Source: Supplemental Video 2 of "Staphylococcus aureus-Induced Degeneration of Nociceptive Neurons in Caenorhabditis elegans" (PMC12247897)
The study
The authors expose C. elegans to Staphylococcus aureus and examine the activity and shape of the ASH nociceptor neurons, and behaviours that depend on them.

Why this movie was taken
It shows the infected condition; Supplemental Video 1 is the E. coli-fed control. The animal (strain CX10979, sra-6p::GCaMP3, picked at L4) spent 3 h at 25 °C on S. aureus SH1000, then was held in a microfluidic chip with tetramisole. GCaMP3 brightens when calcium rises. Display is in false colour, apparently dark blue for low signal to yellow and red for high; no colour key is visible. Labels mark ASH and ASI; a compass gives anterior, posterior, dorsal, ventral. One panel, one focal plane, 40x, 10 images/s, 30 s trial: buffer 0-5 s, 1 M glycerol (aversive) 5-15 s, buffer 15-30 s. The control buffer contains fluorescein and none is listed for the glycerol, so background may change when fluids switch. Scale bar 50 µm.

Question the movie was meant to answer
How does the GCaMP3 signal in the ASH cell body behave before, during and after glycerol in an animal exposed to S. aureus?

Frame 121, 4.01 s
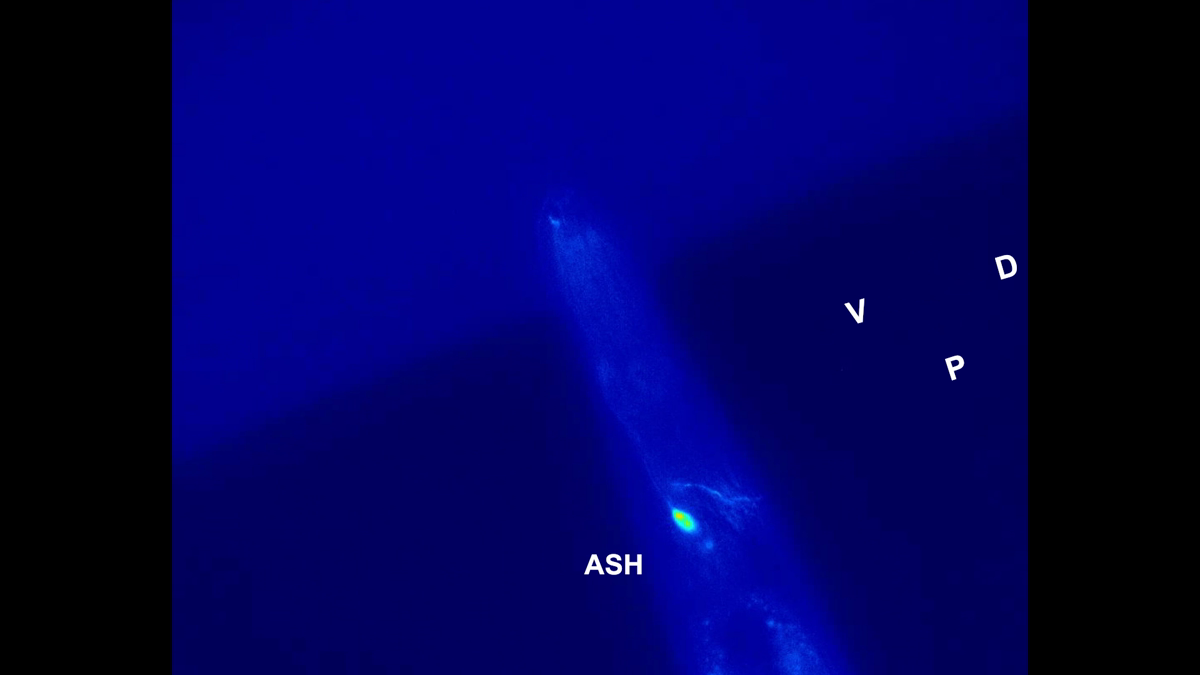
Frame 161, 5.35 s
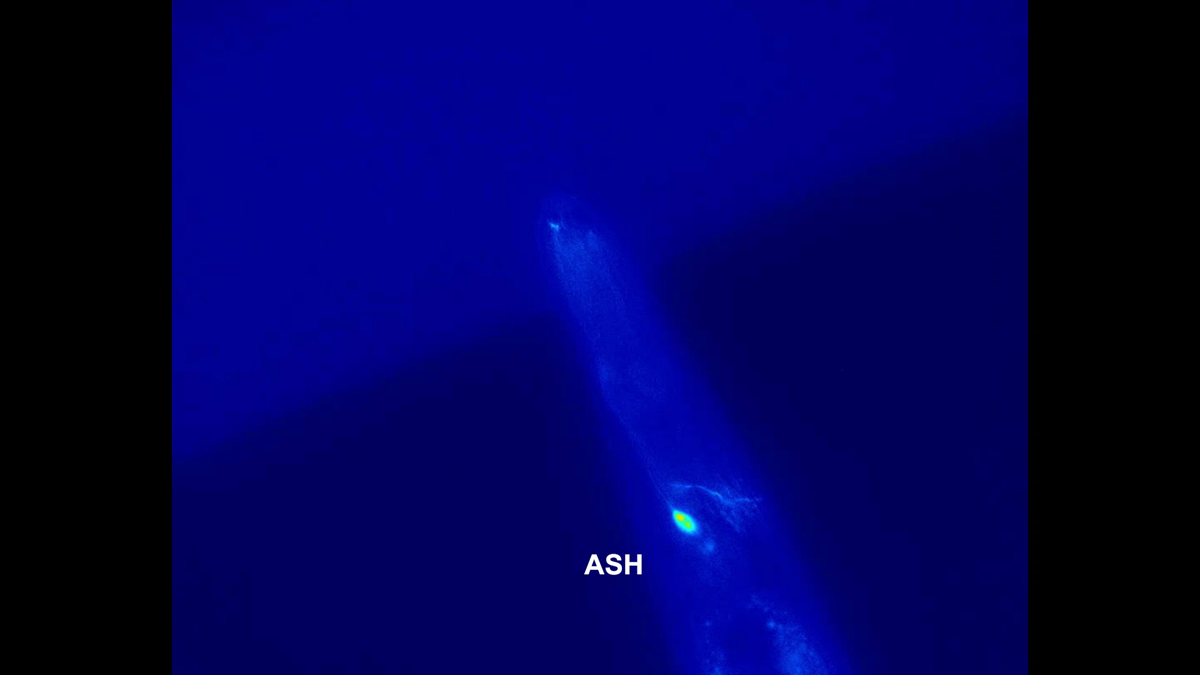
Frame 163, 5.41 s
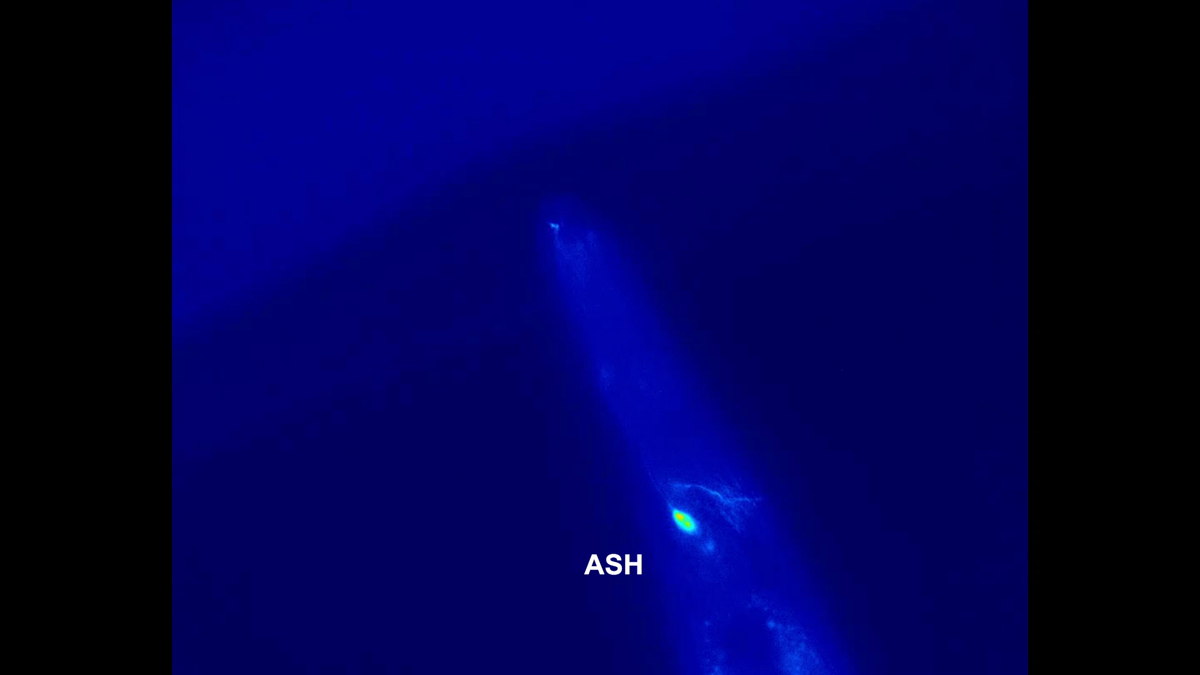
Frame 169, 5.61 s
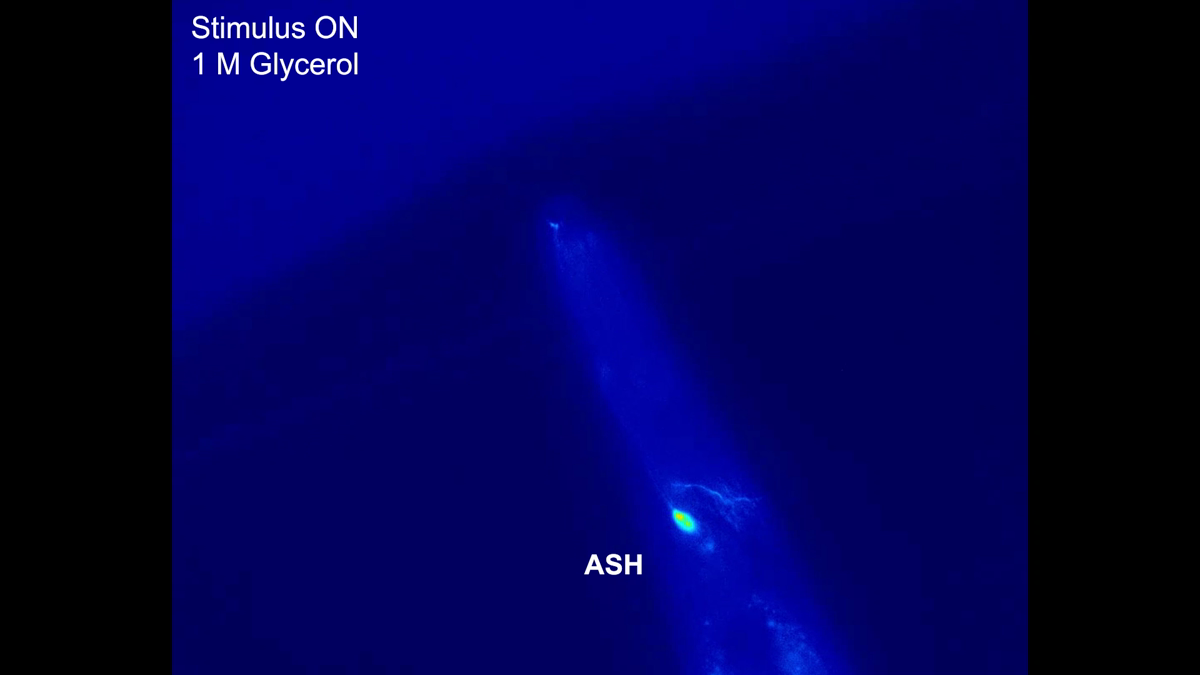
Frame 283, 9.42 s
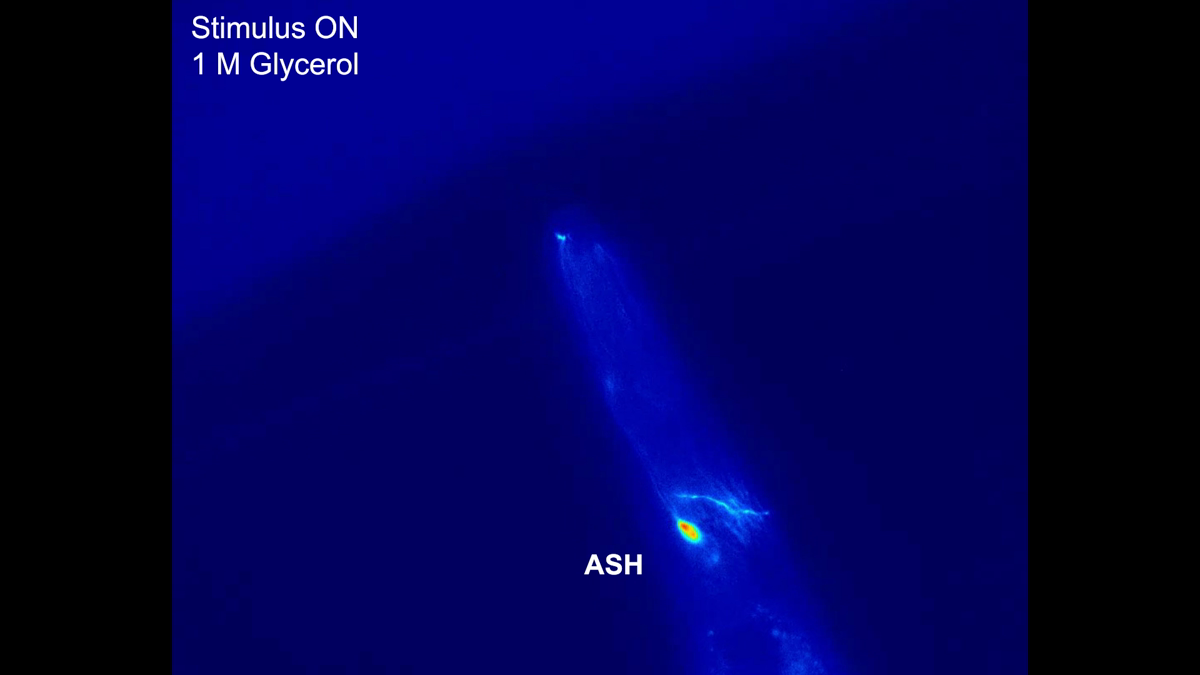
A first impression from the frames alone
ASH somatic calcium starts late, then accelerates. Seen: fluorescein leaves the nose by 5.41 s, but the soma is still flat or slightly lower at 6.85 s. It rises only slightly by 7.68 s and clearly between 8.55 and 10.26 s. In the single E. coli control movie (earlier notes) the rise starts about 0.4 s after arrival. Known: osmotic transduction at the cilium is upstream of somatic voltage-gated calcium entry. Inference: the slow foot followed by a steeper rise could mean that weak receptor current takes time to reach the threshold for voltage-gated entry, so S. aureus exposure might delay recruitment as well as reduce gain. Slow delivery of glycerol into the amphid pore, for example through mucus or bacteria at the nose, would look the same. The steep part overlaps a head slide, so focus may exaggerate the acceleration.

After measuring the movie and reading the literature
Slow-starting pain-neuron response is within control animals' range
In one infected worm the ASH pain neuron began brightening about 1.5 s after glycerol reached the nose and then sped up, but about 7 of 20 responding uninfected worms plotted in the same paper were later still, so this delay cannot be put down to infection.

The decisive test, matched onset times in many infected and control animals, cannot be run: the paper supplies one movie per condition and no raw traces. What can be checked goes against an infection effect.

The first reader saw correctly. In this S. aureus-exposed worm, fluid changes at the nose at about 5.4 s, yet the ASH cell body does not leave its noise until 6.9-7.0 s. A weak foot, possibly starting at 6.2-6.5 s, gives way near 7.4 s to a climb two to four times steeper. The earlier dip is mostly lost fluorescein glow, since the local background falls too. The large head slide starts later, near 8.1 s, and gut granules stay sharp, although a small movement lies close to the break.

The E. coli movie differs: its soma rises at 5.8 s, within 0.3 s of the fluid change, and shrinking that trace does not reproduce the infected one. But it also accelerates, so that shape does not mark infection.

One worm against one worm is not an effect of infection. The supplement plots every animal. Of 23 E. coli-fed rows, 20 respond clearly; reading by eye when each reaches about +30%, 7 of 20 are later than the infected movie's 9.0 s, 13 are earlier, and only about 3 are as early as the control movie's 6.8 s. The infected movie is thus on the slow side of the control range but inside it, and the control movie is near its fast edge. Infected rows cannot be counted at the same threshold; responders span about 7 s to after 15 s. The group means share a dip and separate mainly in steepness, with the infected mean recrossing zero about 0.5 s later. A small real shift therefore stays possible.

The mechanism is untested. Late recruitment of voltage-gated calcium entry is plausible, but nothing here measures voltage, somal calcium is an ambiguous guide to depolarization, and the nose tip is confounded by motion. Slow entry of glycerol to the amphid pore would look the same. The late peak at 17.1 s does not decide, because both group means also peak near 17 s.

The text analyses only maxima and does not discuss latency where read or searched. Nearest other work shows that stress or age changes ASH peak and slope to glycerol, not infection-delayed onset. Verdict: a true description of one worm, best explained by variation already plotted in the source.

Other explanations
1. Slow access of glycerol to the cilium in infected worms (mucus, bacteria): about 15%. For: infected soma rises until 17.1 s although buffer is back by 15.2-15.5 s. Against: both Fig 1B means peak near 17 s, so the lag is not infection-specific and may be an OFF response. Untested: fluorescein shows bulk fluid, not the pore.
2. Infection weakens receptor current so that voltage-gated entry is recruited late (first reader's idea): about 12%. For: a foot and a break near 7.4 s in soma and nerve-ring process; the process leads the soma by about 0.4 s. Against: 7 of 20 control responders are later. Untested: voltage, channels; the nose tip is confounded by motion.
3. Focus or motion: about 5%. Cannot explain the delay; small motion at 7.6-8.0 s could sharpen the break, but sharpness is steady.
4. Display scaling or fluorescein loss: about 3%. Explains most of the early dip, not the delay; slopes depend on the fitted colour path.

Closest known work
Nearest: PMC12247897, the source (opened): same stimulus and animals; plots onset spread but analyses only maxima.
PMC5138595 (opened): ASH to 1 M glycerol; oxidative stress alters peak and rising slope. Same: a stressor changes rise kinetics. Differs: no infection, mostly increases, no onset latency.
PMC5570957 (opened): age and drugs change ASH peak and slope; population variability noted. No infection or latency.
PMC6062085 (opened): model of glycerol-evoked ASH calcium with ON and OFF responses; no infection.
PMC9354622 (opened): neuromodulators lower somal calcium with either more or less depolarization; somal calcium alone cannot tell.
PMC2996360 (opened): egl-10 mutants avoid late although ASH calcium is normal; behavioural delay.
PMC12777361 (journal version): could not be opened. Searches 25-27, 34, 36 returned no report of infection-delayed ASH onset.
Left as new: only the untested idea of an infection-specific delay.

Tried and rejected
Pure gain reduction of the control trace: rejected for this pair (RMS 8.8 against 1.4-2.7). Focus as cause of the delay: rejected. Nose-tip cilium timing: unusable because of motion. First control nose-fluid box lay on the dendrite and was re-measured. 'Far top-left' box measured the stimulus label and was discarded. Nerve-ring process leading the soma (6.5 against 6.9 s infected; both 5.8 s control): a thin region with weak foot in 1 animal, not enough for a claim. Offset lag as a test of slow delivery: not diagnostic. Equal-threshold count of infected heat-map rows: not possible.

